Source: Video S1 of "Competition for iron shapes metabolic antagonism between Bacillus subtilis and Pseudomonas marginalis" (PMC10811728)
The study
The authors grow colonies of the two soil bacteria close together on agar and test what bacillibactin, the main iron-binding molecule (siderophore) secreted by B. subtilis, does in their interaction. They compare the B. subtilis strain DK1042 (wild type) with a ΔdhbA mutant, which cannot make bacillibactin or its precursor DHB.

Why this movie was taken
It is the timelapse of the basic pairwise colony assay. Left panel: DK1042 next to P. marginalis PS92. Right panel: ΔdhbA next to PS92. In each panel B. subtilis is the left spot and PS92 the right. B. subtilis constitutively expresses mKate2 (magenta); PS92 constitutively expresses msfGFP (green). In the standard assay, 2 µl spots are placed 5 mm apart. Colonies grow on solid King's B agar at 30 °C inside a stereomicroscope, with one image every 15 min for 72 h. The clock is at top left; scale bar 3 mm.

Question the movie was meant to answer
How do the size, shape and position of the two neighbouring colonies change over three days, and does this depend on whether B. subtilis carries dhbA?

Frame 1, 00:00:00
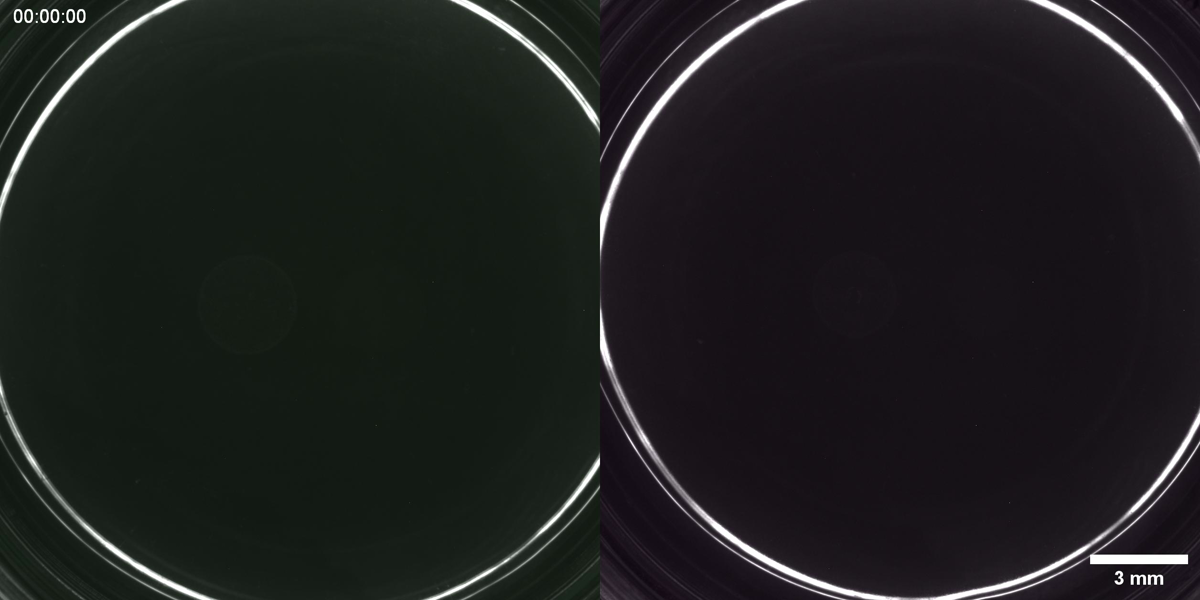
Two soil bacteria have just been placed as neighbours on King's B agar, where they will share nutrients and a limited pool of usable iron. B. subtilis normally answers iron shortage by lifting Fur repression of the dhb operon and secreting bacillibactin, a catecholate that binds ferric iron tightly and is taken back up through the Feu transporter (PMC6697725). Fluorescent pseudomonads such as P. marginalis typically secrete pyoverdine, and King's B is known to favour its production, so both partners probably draw on the same iron by diffusion through the agar, before any cells touch. Deleting dhbA removes bacillibactin and its weaker-binding precursor DHB, so the paired panels ask whether these molecules decide how much ground each colony gains.

At time zero neither species has built a colony. Each inoculum is only a faint disc left by the settled drop: about 3.1 mm wide for wild type and 2.6 mm for ΔdhbA, with PS92 barely discernible beside them. Centres lie about 4 mm apart in both pairs, but the wider drops leave only about 1.1 mm of bare agar in the wild-type pair against 1.6 mm in the mutant pair, so the two tests do not start equal. Neither mKate2 nor msfGFP rises clearly above background, as expected for a thin layer of cells before multiplication. No interaction is visible yet.

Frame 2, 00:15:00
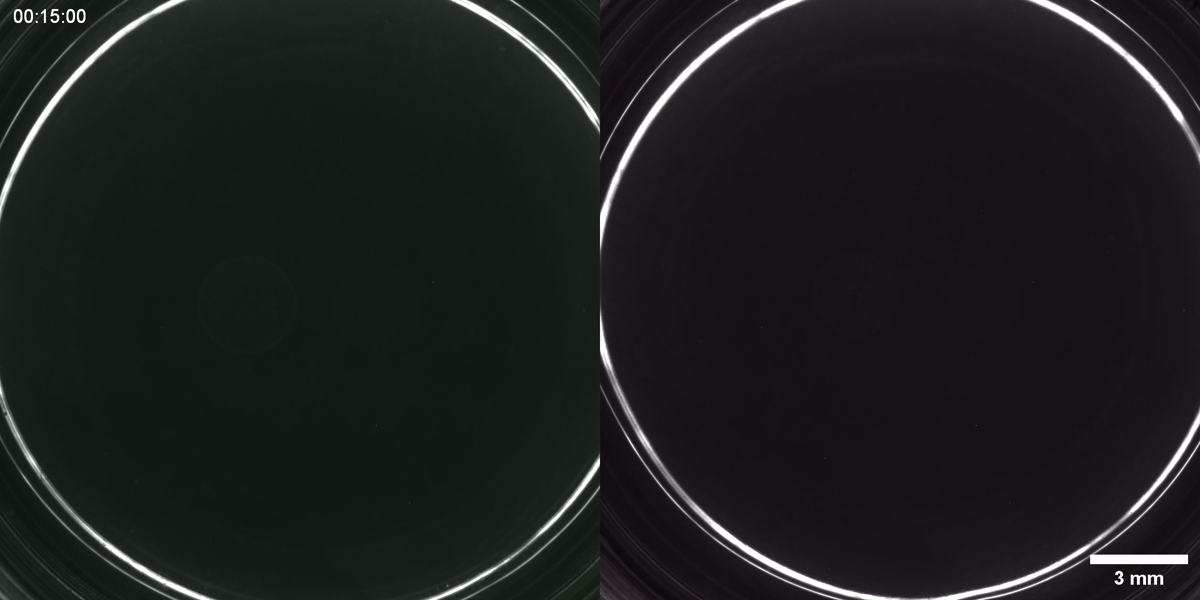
Neither species has visibly grown in these 15 minutes. Both B. subtilis inocula keep the footprint of the settled drop, PS92 is still hardly distinguishable from bare agar, and neither mKate2 nor msfGFP has risen above background. The slightly clearer rim around the ΔdhbA spot is too small a change to count as growth.

This is what lag phase would look like: the transferred cells are probably adjusting their ribosomes and metabolism to King's B at 30 °C. Even fast-growing B. subtilis typically needs about 20 minutes or more per division in rich medium, so a quarter of an hour allows at most a fraction of a doubling, too little to thicken the layer detectably. With so few cells, iron demand and siderophore output are probably still low, so the lack of any difference between wild type and ΔdhbA does not yet test bacillibactin's role.

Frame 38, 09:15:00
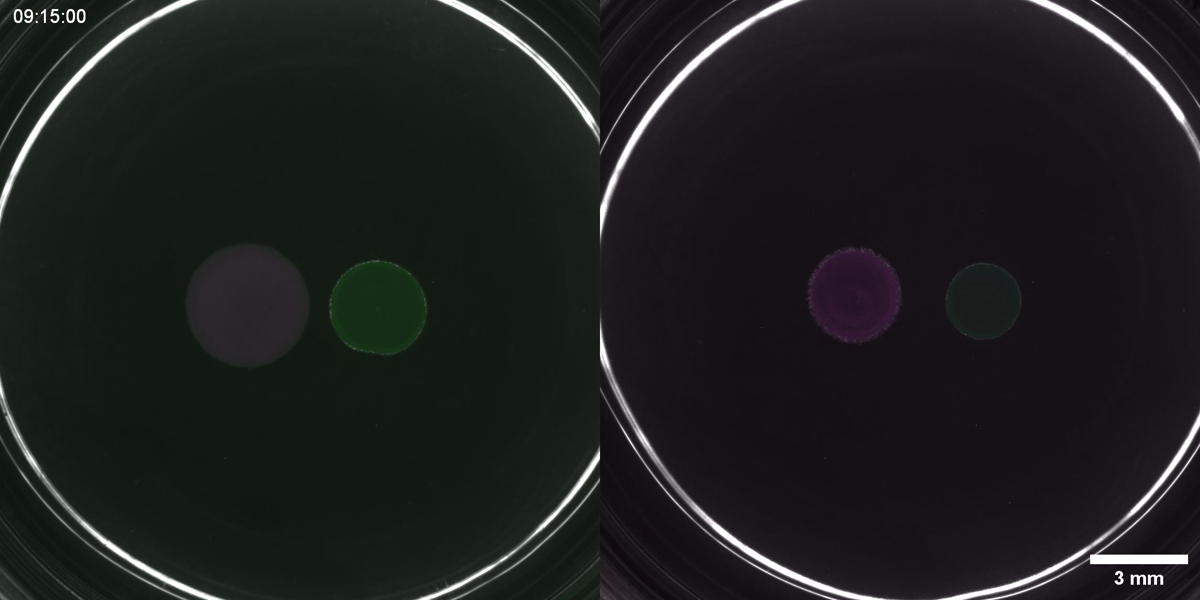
Both species have left lag phase and built colonies, and the two B. subtilis strains are beginning to diverge in spread more than in reporter output. All four spots stay thin until about 04:45. mKate2 then emerges at about 05:00 in ΔdhbA and nearer 06:00 in wild type, with msfGFP following by about 06:30, as expected when multiplying cells stack up and their reporters mature. Wild type first thickens at its rim, where cells meet fresh medium, then fills in rapidly between about 06:30 and 07:30 and spreads from about 3.1 to 3.7 mm with a smooth edge. ΔdhbA gains only about 0.3 to 0.4 mm and keeps a finely jagged margin, although its mKate2 is no later or weaker than wild type's, so the mutant is not failing to start. Slow iron acquisition without bacillibactin or DHB could limit its spreading, but its smaller starting spot may contribute.

PS92 has grown denser with little outward spread. It is larger beside wild type mainly because its drop settled wider there, so this is not yet a bacillibactin effect. Display scaling may differ, so reporter brightness cannot rank the strains precisely. The colonies remain round and separated, leaving only diffusible interactions possible.

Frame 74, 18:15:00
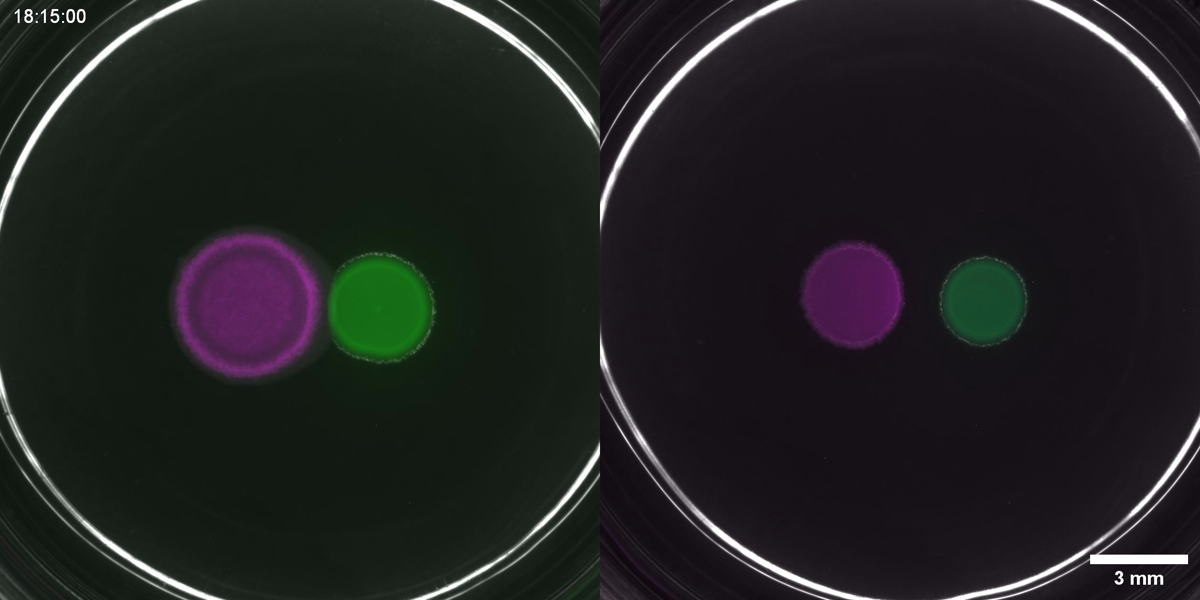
Wild-type B. subtilis is now pushing a thin front toward PS92 and has reached its edge, while ΔdhbA remains separated. From about 12:15 a pale, mKate2-poor fringe extends beyond the wild-type colony, widest on the side facing PS92, and it meets PS92 around 15:15 to 16:45. The fringe is probably a sparse cell film, perhaps spreading on surfactin-wetted agar, though fluid alone is possible. Behind it, a strong mKate2 ring forms from about 15:15, suggesting that well-fed peripheral cells are piling up. The mKate2-rich colony reaches roughly 4.4 mm.

PS92 hardly advances toward wild type: its ragged rim persists on the free side but is missing where they meet, and its shape flattens there. Local crowding, nutrient or iron depletion, or secreted inhibitors could cause this. Beside ΔdhbA, PS92 expands all around, from about 2.3 to 2.7 mm, while the mutant reaches only about 3.3 mm without a fringe or strong ring. This fits a dhbA-dependent advance, but the wild-type pair began closer together.

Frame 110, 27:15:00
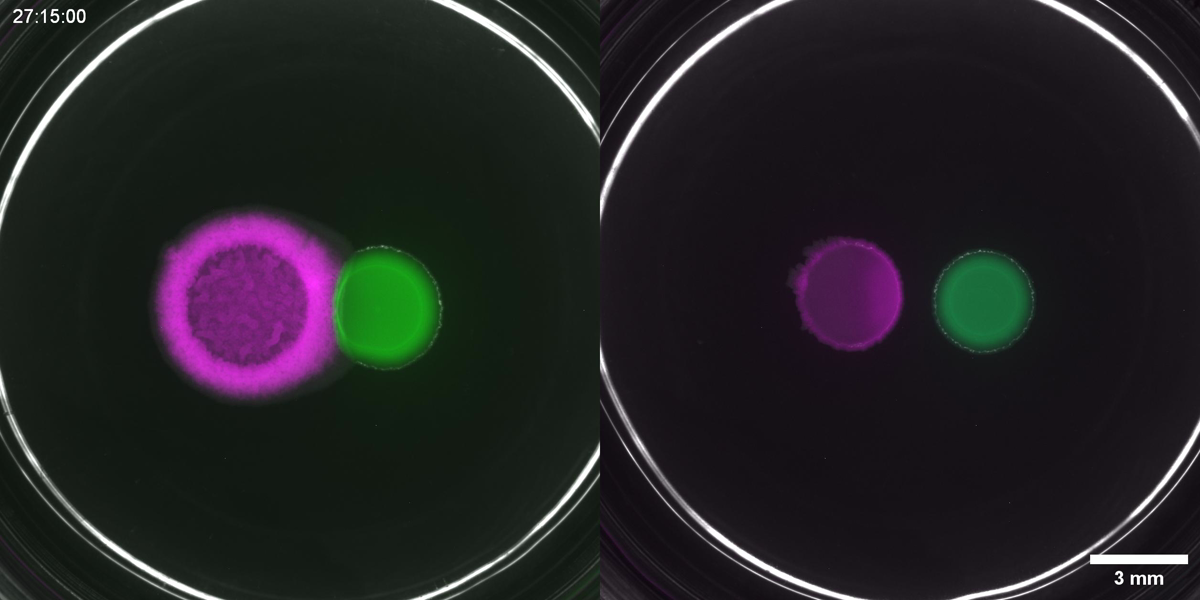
Wild-type B. subtilis has turned its sparse advance into a dense invading colony, while ΔdhbA is nearly stalled. The mKate2-rich wild type widens steadily from about 4.4 to 5.6 mm, its peripheral ring broadens, and the dense front reaches PS92 at about 21:15 to 22:45. mKate2 becomes strongest at that contact, probably because advancing cells pile up there. From about 24:15 the wild-type interior wrinkles, suggesting matrix-rich biofilm growth, although no matrix reporter is present. ΔdhbA stays flat, which fits pellicle work in which loss of DHB, rather than of finished bacillibactin, crippled B. subtilis biofilms (PMC6697725).

PS92 gives up roughly 0.2 mm on the contact side but still creeps outward on its free sides, so it is confined or displaced rather than stopped. From about 24:15 a thin msfGFP-bright ridge lines the contact, suggesting that PS92 cells are being packed together there. Pushing, overgrowth or local killing could each explain the lost edge.

ΔdhbA holds its PS92-facing edge and adds only small lobes on the far side, perhaps where competition for iron is weaker. Yet mKate2 rises by nearly half in its facing part while the centre stays flat, so the cells nearest PS92 still accumulate reporter, for unclear reasons. PS92 beside it grows all around, to about 3.1 mm, strengthening the case for a dhbA-dependent advance.

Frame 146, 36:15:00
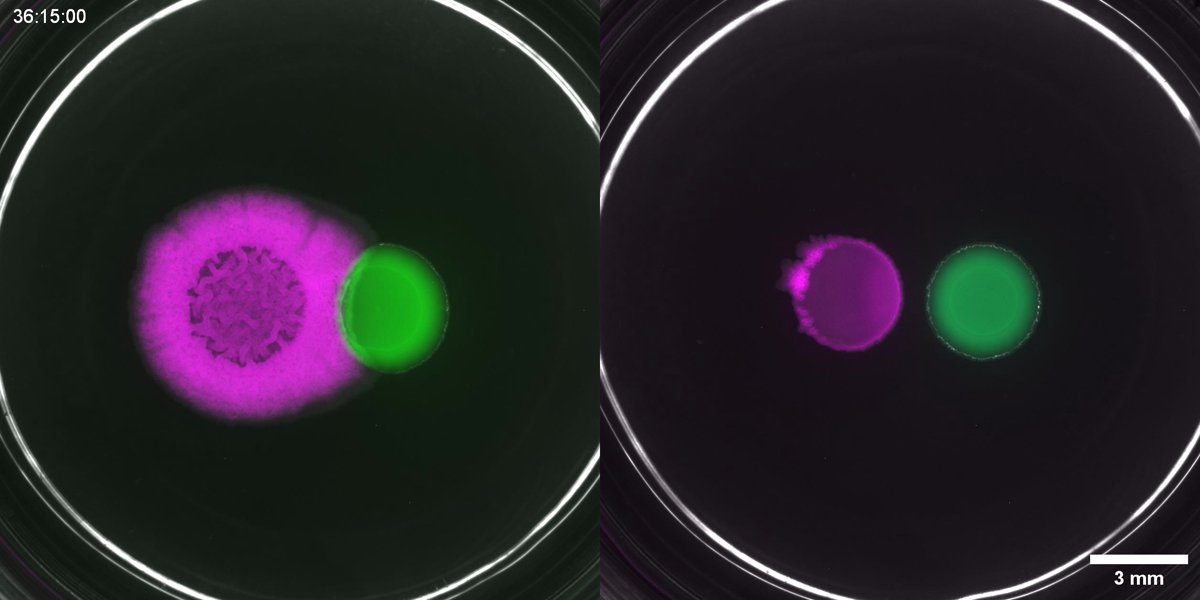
Wild-type *B. subtilis* keeps expanding and begins to enter and envelop its neighbour, widening from about 5.6 to 6.9 mm as its dense front fills the sparse fringe and wraps PS92's flanks. Central wrinkles coarsen, and a radial crease that already notches the outer ring on the PS92 side by about 28:45 is joined by others toward 36:15. This fits a cohesive biofilm buckling as it grows, though matrix is still inferred.

PS92 loses about another 0.2 mm at contact while its free edge gains a similar amount. From about 33:15 its outermost contact margin becomes a pale, mottled band where msfGFP weakens and mKate2 climbs, so the paleness mostly reflects both species' signals overlapping. *B. subtilis* is therefore probably climbing over or mixing with these cells; lower msfGFP alone does not prove killing. With growth on the free sides now balanced by loss at contact, PS92's msfGFP-rich area levels off near 10 mm².

ΔdhbA remains fixed toward PS92, but its far-side lobes extend about 0.35 mm and become its strongest mKate2 region, first in small spots from about 30:15. Relief from PS92's iron competition could explain this polarity, though a faster-growing variant is possible. PS92 grows to about 3.5 mm and alone narrows the gap, to roughly 0.7 mm.

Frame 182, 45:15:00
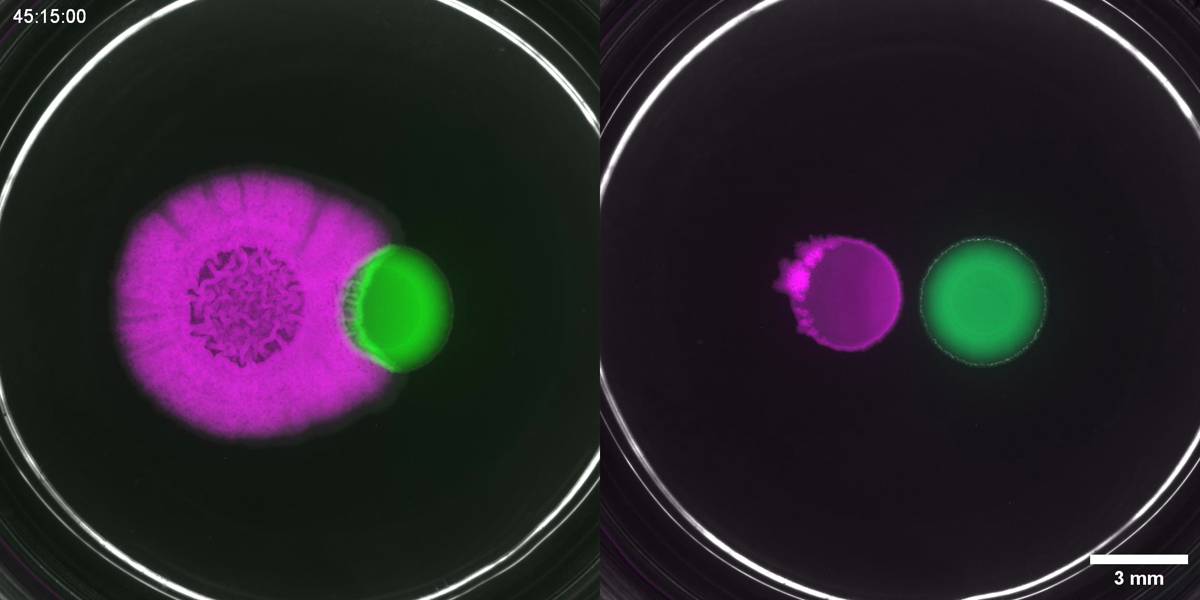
Wild-type *B. subtilis* is taking over PS92's contact margin while continuing to expand, with the dense colony growing from about 6.9 to 8.1 mm across its unobstructed axis. Its wrinkled core keeps the same size, so growth is peripheral, and the lengthening radial creases suggest the ring is still buckling.

At the contact, the pale band widens and becomes striped across the front from about 39:15. Inside it msfGFP falls while mKate2 rises, though still well below the level of the dense colony and partly mixed with scattered light, so *B. subtilis* is entering PS92's ground thinly rather than as a dense sheet. Just ahead, PS92 forms a msfGFP-bright ridge that retreats with the front, suggesting that some of its cells are pushed together, or respond to the invader by holding more reporter. The band's outer edge stays near the old border and PS92's inner growth rings do not shift, so the colony as a whole is not pushed aside. PS92's free edge still creeps outward by about 0.1 mm, but its msfGFP-rich area now begins to shrink.

ΔdhbA gains only about 0.1 mm, in its far-side lobes, where mKate2 reaches its highest level. PS92 beside it grows evenly from 3.5 to 3.9 mm, narrowing the gap to about 0.5 mm, so the mutant does not visibly restrain it.

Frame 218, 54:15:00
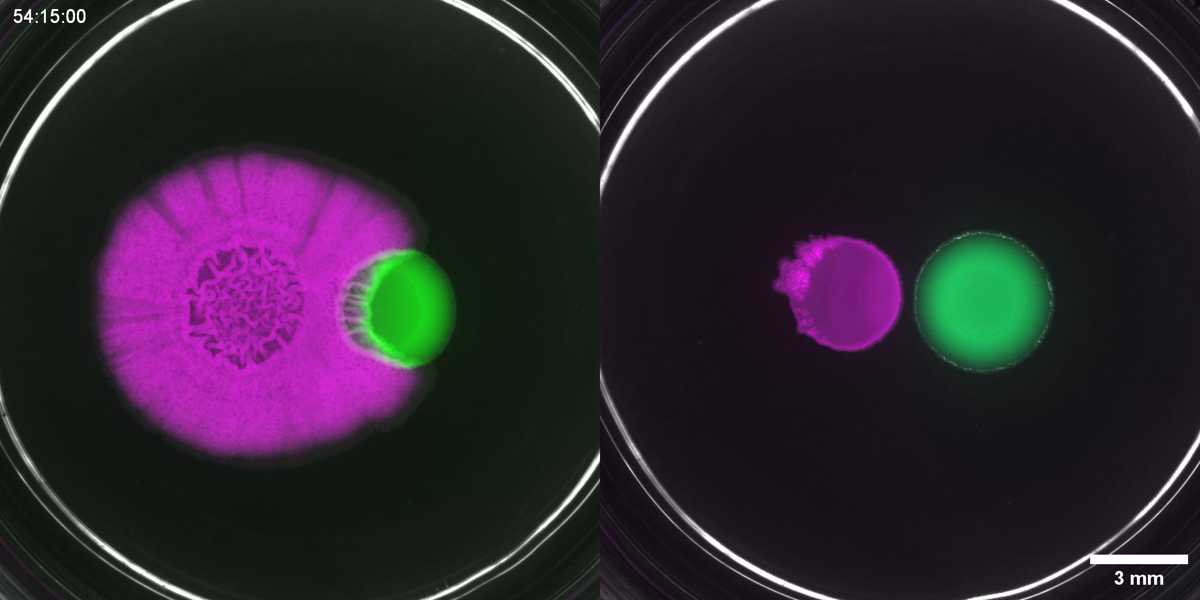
Wild-type *B. subtilis* is closing around PS92 from both flanks and filling the ground it has taken, and PS92 has passed from stalling to losing territory. The dense mKate2 colony grows from about 8.1 to 9.2 mm across its unobstructed axis at an almost unchanged pace, and its arms advance about 0.8 mm farther along PS92's sides. PS92 narrows there from about 3.9 to 3.6 mm, its free edge gains less than 0.1 mm, and its msfGFP-rich area falls from about 9.3 to 8.1 mm².

The front at which mKate2 overtakes msfGFP moves about 0.3 mm into PS92, roughly three times its advance in the previous nine hours, again behind a msfGFP-bright ridge. The band behind it holds strands and darker gaps and keeps gaining mKate2, so the strands are most likely folds of *B. subtilis* mixed with or lying over remaining PS92. Against another neighbour, *B. simplex*, B. subtilis chains likewise invaded and then covered the colony (PMC5515258). Whether PS92 cells die here, or how far iron or nutrient exhaustion contributes, is not shown.

ΔdhbA has essentially stopped spreading. Its far-side lobes fade somewhat while its centre slowly brightens, so the colony evens out. Wild type's mKate2 also declines while it keeps growing, so fading alone does not show that the lobes lost a growth advantage. PS92 beside the mutant still spreads evenly, from about 3.9 to 4.3 mm, narrowing the gap to about 0.3 mm. PS92 can therefore still expand at this age, so its stall beside wild type is not simply colony ageing.

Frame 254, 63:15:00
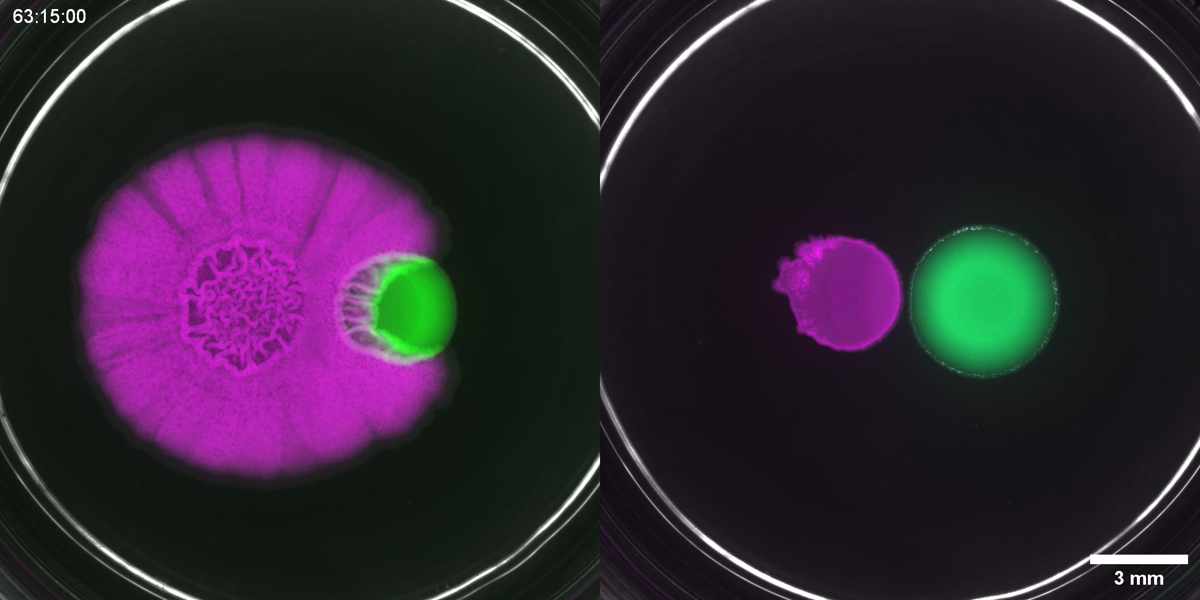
Wild-type *B. subtilis* keeps expanding at its earlier pace while shrinking PS92's msfGFP-rich territory from the contact side and both flanks. The dense mKate2 colony widens from about 9.2 to 10.4 mm across its unobstructed axis, and its arms advance another 0.7 to 0.9 mm along PS92, led by the thin fringe. PS92 narrows between them from about 3.6 to 3.1 mm, and the front where mKate2 overtakes msfGFP moves in by another 0.3 mm.

The ground behind that front is now mainly *B. subtilis*: mKate2 in the older part of the band approaches the level of the surrounding colony, while msfGFP drops to a weak remainder. The band's outer boundary still marks PS92's former edge, and PS92 keeps its msfGFP-bright ridge just ahead of the front. This fits invasion and overgrowth in place, with some PS92 cells packed ahead of the invader, rather than displacement of the whole colony.

PS92's free edge, although facing open agar, has essentially stopped. A diffusible effect such as iron sequestration by bacillibactin or another secreted inhibitor could explain this, but wider nutrient depletion remains possible.

ΔdhbA stays static in outline as its far-side mKate2 fades further. PS92 beside it grows from about 4.3 to 4.6 mm, leaving a gap near 0.2 mm, still without clear contact.

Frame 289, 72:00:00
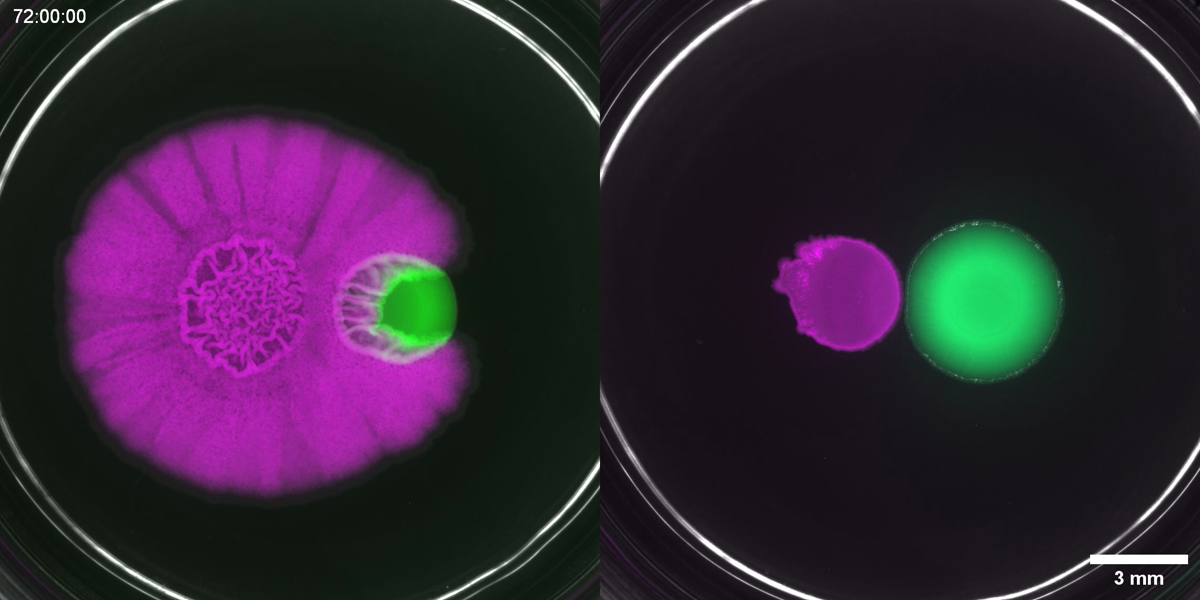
Wild-type *B. subtilis* encloses PS92 on three sides by 72 h and is still shrinking it from each of them. The dense mKate2 colony spreads steadily, from about 10.4 to 11.5 mm, and one arm draws level with PS92's free edge while the other passes it by about 0.3 mm, with the thin fringe beyond. PS92's msfGFP-rich territory narrows between them from about 3.1 to 2.7 mm, and at the contact its edge gives way by a further 0.2 mm, more slowly than before; the free edge stays put. The band inside PS92's old border now carries mKate2 close to that of the surrounding colony, with pale strands where msfGFP remains, so *B. subtilis* occupies this ground, though killing of PS92 remains unproven. In all, PS92's msfGFP-rich area has fallen to about 5.2 mm², roughly half its peak.

ΔdhbA stays static. PS92 beside it slows only slightly, growing from about 4.6 to 4.8 mm and closing the gap to under 0.1 mm, so the margins almost touch without visible mixing.

Over three days, dhbA thus accompanies *B. subtilis* expansion and PS92 restriction. Iron capture by bacillibactin or DHB is a plausible cause, but the wild type's sheer size also takes nutrients and space, and starting spots differed. Iron supplementation and dhbA complementation would separate these.

